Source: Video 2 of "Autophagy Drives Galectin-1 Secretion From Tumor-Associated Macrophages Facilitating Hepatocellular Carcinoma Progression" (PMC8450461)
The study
The authors ask how galectin-1 (Gal-1), a lectin without a signal sequence for the conventional secretory route, gets out of cells, mainly macrophages exposed to medium from mouse hepatoma cells. They test whether autophagy and vesicle-trafficking proteins play a part.

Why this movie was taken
It follows Gal-1 live in mouse embryonic fibroblasts lacking Atg5, a protein needed to form autophagosomes; a companion movie shows wild-type fibroblasts. Cells were transfected with GFP-tagged Gal-1 (green) and filmed by TIRF microscopy, used to pick out labelled vesicles close to the plasma membrane. Single panel, one colour. A white arrowhead lies beside a bright green dot; the available text does not explain the arrowhead, but refers to such spots as GFP-Gal-1 dots. No clock or scale bar is visible, and the frame interval and any stimulation are not stated. The file has no descriptive caption; the genotype is inferred from the file number and the text.

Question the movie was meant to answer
How do GFP-Gal-1 dots near the plasma membrane behave over time in cells without Atg5?

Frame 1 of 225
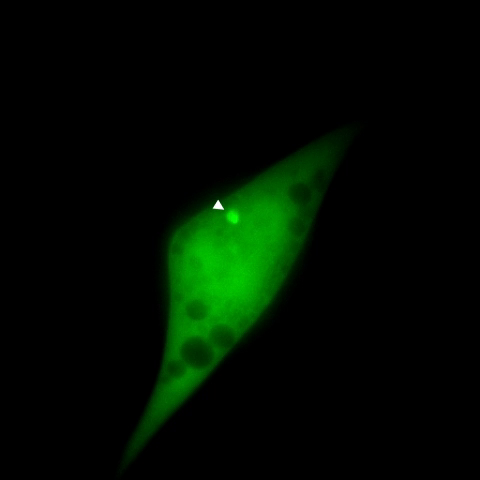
This fibroblast holds most of its galectin-1 free in the cytoplasm: GFP-Gal-1 spreads through the whole spindle-shaped cell and into both tapering ends, as expected for a small soluble lectin made on free ribosomes. Without a signal sequence, Gal-1 does not enter the ER and Golgi, yet it is known to act outside cells by binding β-galactoside sugars on glycoproteins, so it must cross a membrane some other way. One candidate is secretory autophagy, in which membranes built with autophagy proteins capture cytosolic cargo and carry it to the surface. Atg5 helps attach LC3 to those membranes, so its absence here tests whether Gal-1 dots still form, move or release their contents.

One dot, marked by the arrowhead near the cell's edge, is much brighter than the surrounding cytosol, so Gal-1 can concentrate locally in this cell. It could be cargo in a vesicle, Gal-1 bound to sugars exposed in a damaged endosome or lysosome, or an aggregate caused by overexpression. Several round compartments exclude GFP-Gal-1; they are probably swollen endosomes or other vacuoles, possibly lipid droplets. The brighter centre probably reflects the thick cell body, perhaps including the nucleus, which suggests illumination reaches beyond the membrane-adjacent layer. A single frame cannot show secretion.

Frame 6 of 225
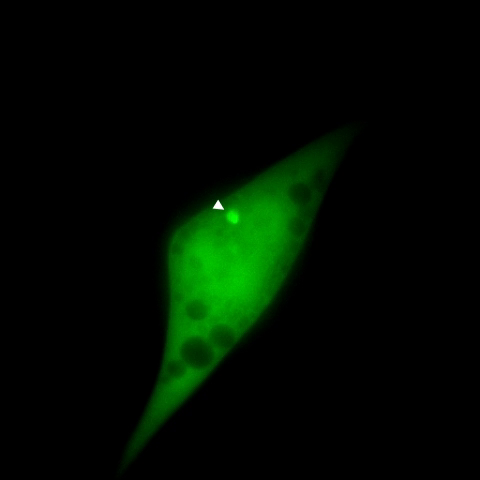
No biological time has visibly passed for this cell: the Gal-1 dot, the vacuoles that exclude Gal-1, the cell outline and the cytosolic pool are identical across these five frames, as if one exposure were being held. Even the fine brightness pattern inside the dot and the cytosol stays the same, whereas a live cell would normally show small fluctuations. The stillness therefore cannot count as evidence that the dot is tethered, aggregated or failing to release its contents, and it cannot be put down to the loss of Atg5.

What remains to look for is clear. A vesicle fusing with the plasma membrane would be expected to lose its GFP-Gal-1 as a brief spreading flash or a sudden dimming. A vesicle moved by motors should travel relative to the vacuoles around it, and an aggregate or a galectin-coated damaged organelle should persist and move with the cytoplasm.

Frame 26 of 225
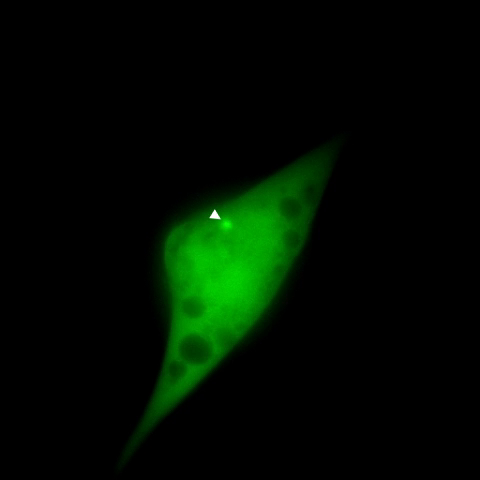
The cell is shortening along its long axis, and the Gal-1 dot is being carried with it. The upper process and its vacuoles have drawn back toward the cell body while the opposite tail barely moved, and the flank beside the dot has rounded into a bulge. Actomyosin contraction with loosening of adhesions at the upper end would probably do this. The dot shifts the same general way as the neighbouring vacuoles, which argues for passive carriage rather than motor-driven transport.

The dot is also smaller, dimmer and softer-edged: its signal above the surrounding cytosol has fallen by at least a quarter, although the cytosolic pool has not visibly faded, so bleaching alone is unlikely. It may have lost some Gal-1, but a move in depth is at least as likely, because the cell edge near the dot has blurred and one vacuole near the tail has faded into the cytosol. No release flash is seen, and the dot persists. All of this change arrives in a single step at frame 26, so only a before and an after are seen, and the path between them is unknown.

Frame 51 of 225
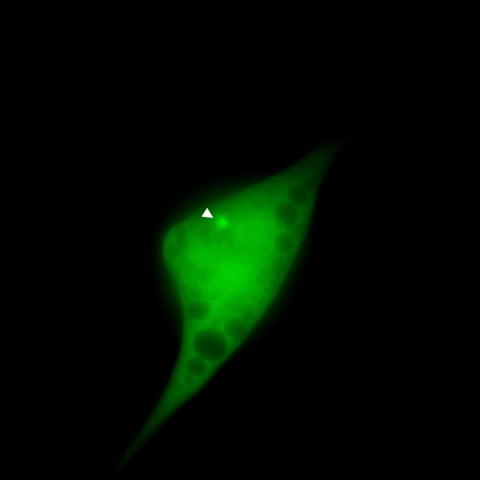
The fibroblast keeps gathering its contents into the cell body while both tips remain nearly in place, so it is probably contracting against ends that are still attached. The flank above the tail has drawn inward, the upper process has become concave and narrower, and vacuoles at both ends have moved inward. Cortical actomyosin tension would probably do this.

The Gal-1 dot persists, somewhat more diffuse but still brighter than the cytosol. It has shifted slightly toward the bulging flank, almost exactly as far as the cytoplasm immediately around it, although the upper vacuoles moved differently. Local flow of the cell body is therefore enough to explain it. Several vacuoles have become clearer and one fainter, and the cell edge near the dot is still blurred, so changes in depth remain a good explanation for the dot's softer edge.

The interval again holds only two views of the cell, one up to frame 50 and one from frame 51. A release flash between them would go unseen, so its absence is weak evidence.

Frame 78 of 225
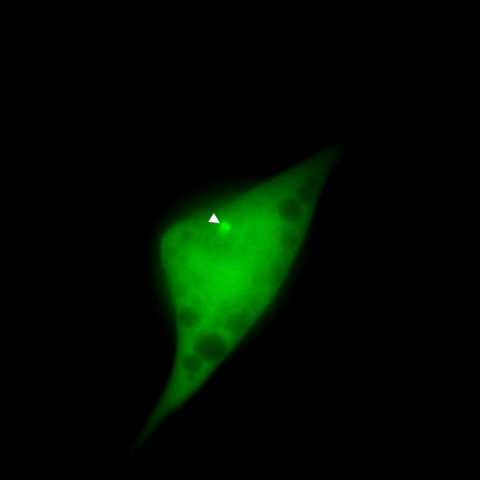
The Gal-1 dot has not regained its first brightness: its core looks a little sharper, but its total signal above the cytosol is unchanged and remains about a third below that in the opening view. A faint haze lies on one side of the core, which could be part of the same structure lying deeper or a second, unresolved one. The cell edge near the dot also remains blurred, so the dimming could still reflect depth or focus, but lost cargo is not excluded at this point. The dot has moved slightly inward from the bulging flank, reversing its earlier shift. Such small back-and-forth movement fits jostling by the deforming cytoplasm better than sustained transport, though a brief motor-driven step remains possible.

The cell is redistributing its volume rather than steadily contracting, as I suggested before. The concave upper flank has filled out, the flank above the tail has spread outward with its neighbouring vacuole, and the tail's end has thinned and dimmed. Local relaxation of cortical tension, with cytoplasm drawn from the tail, could do this.

The cell again looks unchanged until late in the interval, so these movements are sampled too sparsely to exclude brief release events.

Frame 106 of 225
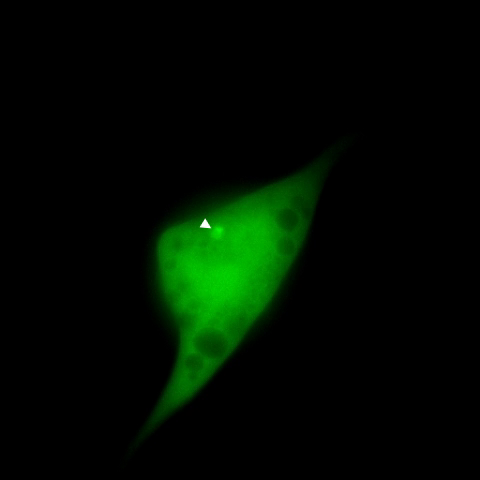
The cell is shifting its contents out of the upper process toward the cell body and tail, partly reversing the last change. The upper process has narrowed and become concave again, its vacuoles have moved toward the body, and the tail has thickened and brightened while the bulging flank has swelled above it. Alternating local contraction and relaxation of the actomyosin cortex, with both ends still attached, would probably do this.

The Gal-1 dot moves back toward the bulge almost in step with a small neighbouring vacuole, which strengthens the case for passive carriage. It now has a smaller, dimmer core beside a broader haze, so it may be two close structures or one irregular body tilting or changing depth. Partial loss of Gal-1 remains possible, but the dot still persists and no release flash appears.

All of this appears as one jump between otherwise unchanging views, so a rapid secretory event could still have been missed.

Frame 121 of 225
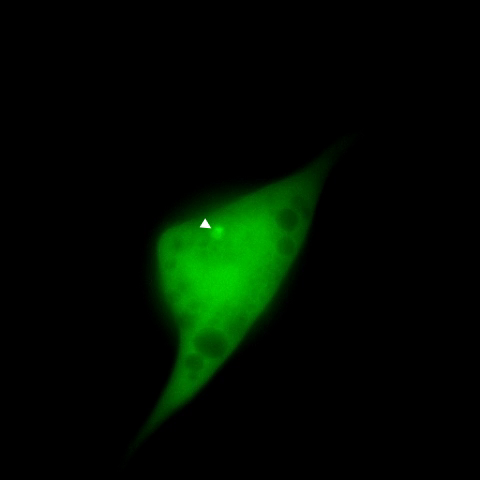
The cell offers nothing new here: the Gal-1 dot, the vacuoles, the cell outline and the cytosolic Gal-1 pool are the same throughout these fifteen frames because a single exposure is being held. The dot keeps its small core and broader haze under the bulging flank, but this repeats one observation and does not show that the core and haze form one stable body, that the dot is tethered, or that no Gal-1 left it during this time. It also says nothing about how quickly an Atg5-deficient cell could move or release Gal-1.

What stands from the record so far is that a Gal-1-rich structure is present in every separate view of this cell, while its signal above the cytosol has declined since the opening. Its identity and fate remain open.

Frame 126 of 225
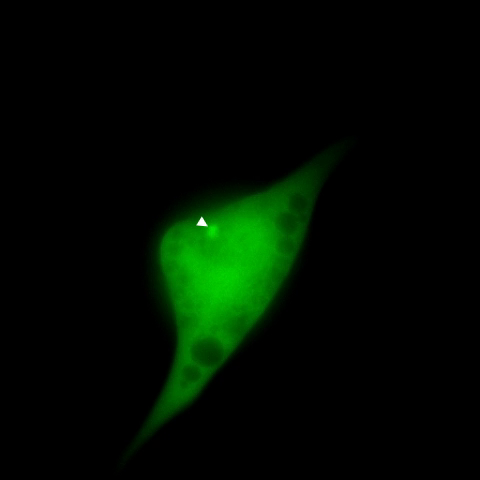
The fibroblast is pushing cytoplasm from its bulging flank and body into the tail, continuing the earlier redistribution. The bulge has rounded and drawn in slightly, while the two large tail vacuoles have moved together toward the tip and the tail beyond them has brightened with more GFP-Gal-1-containing cytoplasm. Cortical contraction around the body, with less resistance in the tail, would probably drive this flow. The largest vacuole has become rounder as it moved, as a soft, fluid-filled compartment might when squeezing relaxes. Another vacuole has become distinct in the upper process, probably by a change in depth.

The Gal-1 dot persists but is at its faintest so far, with the bright core gone and a more even, slightly elongated glow in its place. The nearby cell edge is at its most blurred too, so the dot may simply lie further from focus, although loss of some Gal-1 remains possible. It has shifted slightly toward the bulge although that flank retreated, the tail vacuoles moved tailward and the cytoplasm around it barely moved on average. The step is less than half the dot's width, so local flow or a short active step could explain it. No release flash is visible.

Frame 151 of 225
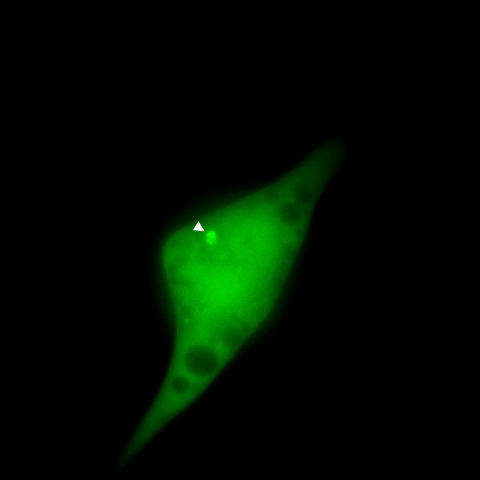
The fibroblast is spreading its contents from the body toward both ends. The bulging flank has drawn in and flattened as the tail vacuoles moved farther tailward and the upper vacuoles moved the opposite way. Cytoplasm carrying GFP-Gal-1 has thickened the tail almost to its tip, and the upper process has become broader and blunter, with its tip slightly retracted. Cortical contraction around the body, plus loosening adhesion at the upper tip, would probably do this.

The Gal-1 dot has become brighter and sharper, resolving into a bright lobe with a dimmer one against it. This supports two touching structures or one irregular body, and makes lasting cargo loss an unlikely reason for the earlier dimming. The clearer vacuole edges suggest a change in focus or depth, although recruitment of more Gal-1 is possible. The dot moved inward as the nearby flank retreated, which again fits passive carriage. A few faint specks are now visible elsewhere, too weak to identify as vesicles. The change again follows an unchanged stretch, and no release is visible.

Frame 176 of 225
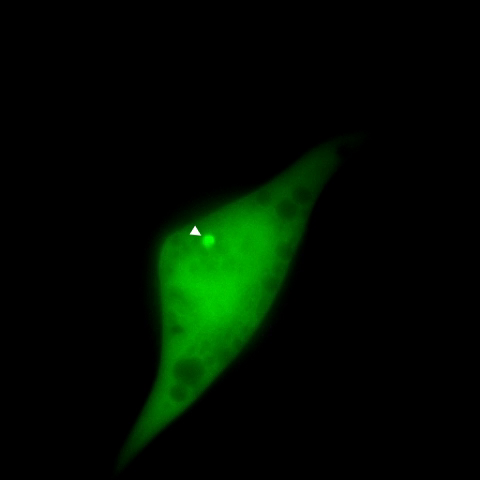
The fibroblast is re-extending its upper process and widening where the body joins the tail. A faint, thin extension now continues past the formerly blunt upper tip, beside a rounded area that excludes Gal-1. This could be cytoplasm refilling a thin process or new protrusion, so my earlier tip retraction may have been mostly local thinning. The flank above the tail has moved outward, and the two tail vacuoles have moved closer together and tailward. The larger one looks smaller and less dark; a change in depth is likelier than fluid loss, since small vacuoles have also become visible along the opposite flank.

The Gal-1 dot is brighter again and now looks like a single round body, but its centre has reached the brightest level the image can show, so any lobes inside it would be hidden. They may also have turned so that one lies behind the other. The dot has moved slightly toward the bulge and tail, broadly with the spreading cytoplasm, so passive carriage remains sufficient. Its Gal-1 signal has nearly returned to the opening level, which fits a return toward focus, though added Gal-1 is possible. No release is visible, although the change again follows an unchanged stretch.

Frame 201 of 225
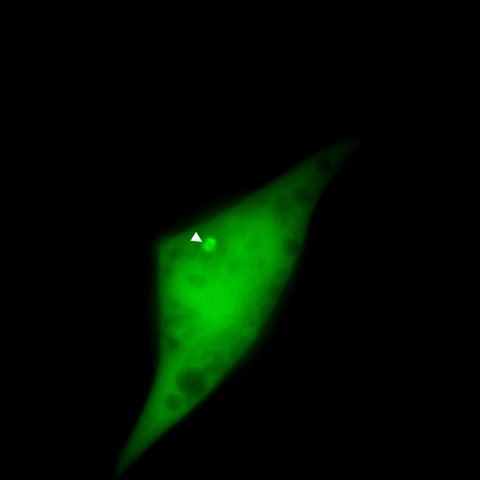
The fibroblast is pulling its bulging flank into a sharp corner with nearly straight edges on either side. This is the shape expected when a cortex under tension is held at one point, so a local adhesion or retraction fibre has probably anchored the corner. The upper process has refilled into a smooth taper, with its outermost vacuole now enclosed by Gal-1-containing cytoplasm. That favours refilling of an existing process over new protrusion. The tail vacuoles have moved farther tailward.

The Gal-1 dot has kept roughly its size but is uneven inside, with bright lobes around a dimmer gap. The uniform look in the previous view therefore need not have meant a uniform body; saturation or overlap could have hidden the lobes. A cluster of small vesicles, Gal-1 around the edge of one compartment, or a lumpy aggregate would all fit. The dot moved slightly tailward with nearby contents, again consistent with passive carriage. Gal-1 remains concentrated there, with no visible release.

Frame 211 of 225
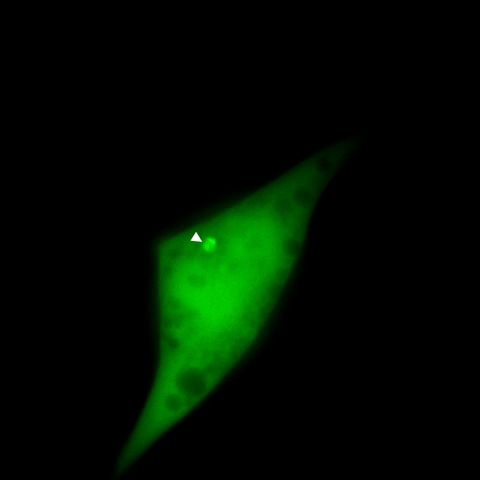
The cell offers no new observation here: these ten frames hold the same view, with the Gal-1 dot's bright lobes around a dimmer gap, the anchored corner, the tail vacuoles and the cytosolic GFP-Gal-1 pool all as before. The unchanged lobes cannot show that the dot's interior is stable, nor decide between clustered vesicles, a Gal-1-lined compartment and an aggregate. The straight flanks likewise cannot tell us how long the cortex holds its tension.

Across the separate views so far, Gal-1 has remained concentrated in one marked dot while the cell around it changed shape repeatedly. The dot's signal above the cytosol fell through the middle of the movie and then returned close to its starting level. This is compatible with a dot that does not release its contents without Atg5. It would also fit a galectin-marked damaged lysosome: galectins 1, 3, 8 and 9 can stay on these for several hours (PMC6565930), and autophagy helps to clear them (PMC12128658). One dot, sparsely sampled, cannot choose between these.

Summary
Galectin-1 is a soluble lectin with no signal sequence, so it fills the cytoplasm and must cross a membrane unconventionally to reach sugars outside the cell. In this fibroblast, inferred to lack Atg5, GFP-Gal-1 stays mostly cytosolic, with one prominent concentrated dot near a flank. The 225 frames hold only nine different views, each held for 25 frames, and the dot is present in all nine. Its signal above the local cytosol fell through the view starting at frame 126, by over a third, then rose again at 151 and was close to its starting level at 176–201. The nearby cell edge blurred as the dot dimmed and was sharper again by the end, so depth or focus is a likelier cause than lasting cargo loss. The dot drifted toward the bulge and tail by about three dot widths, mostly with the surrounding cytoplasm.

The cell meanwhile redistributed its contents between body, upper process and tail. Its flank bulged (26–121), drew in (126–151), then formed a sharp corner by 201. Actomyosin tension between attached ends probably drove this. Real times are unknown.

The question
The movie answers partly. In this cell the GFP-Gal-1 dot persists, drifts without sustained directed transport, and shows no visible release; frames 1, 51, 126, 151 and 201 show this best. Atg5 is therefore not strictly required for a Gal-1-rich dot to exist, if the inferred genotype is right.

The companion movie of a wild-type cell, also nine views, shows two marked dots. A large one fades from its fifth view on, is next marked well across the cell body, and is no longer marked in the last view, although a faint speck remains nearby. A smaller one persists while moving from a process toward the body. That contrast is compatible with more movement or loss of Gal-1 dots when Atg5 is present. It cannot show that losing Atg5 blocks release: there is one cell of each kind, the larger wild-type dot cannot be followed with certainty between views, brightness scaling seems to vary in that movie, and brief fusion events could fall between exposures. Nor is the dot shown to be a vesicle or to lie at the plasma membrane, because deep cytoplasm is also visible.

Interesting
First, the dot's lobes and dimmer gap (151, 201) could mean clustered vesicles, Gal-1 lining a damaged endosome or lysosome, or a lumpy aggregate. The larger wild-type dot looks ring-like in some views, so a Gal-1-lined compartment is possible with or without Atg5. Galectins 1, 3, 8 and 9 can stay on damaged lysosomes for hours (PMC6565930) and autophagy helps to clear these (PMC12128658), so a persistent dot could reflect failed clearance rather than blocked secretion. I am moderately sure of the lobes, unsure of their cause. Correlative electron microscopy, LAMP1 and galectin-3 markers, and a sugar-binding-dead Gal-1 would separate these.

Second, large vacuoles exclude Gal-1 and persist throughout. They could be swollen endosomes or lysosomes, or lipid droplets. The wild-type cell also has many Gal-1-excluding vacuoles, so their presence alone cannot be put down to Atg5 loss. Fluid-phase dextran, LAMP1 and lipid dyes, with counts in wild-type and Atg5-rescued cells, would test this.

Third, the flank bulges and then straightens into a corner while the processes remain extended, suggesting alternating cortical tension and a new anchor. I am confident of the shapes, less so of the mechanism. Myosin inhibition and paxillin imaging would test it, and would show whether the dot's drift depends on cell deformation.

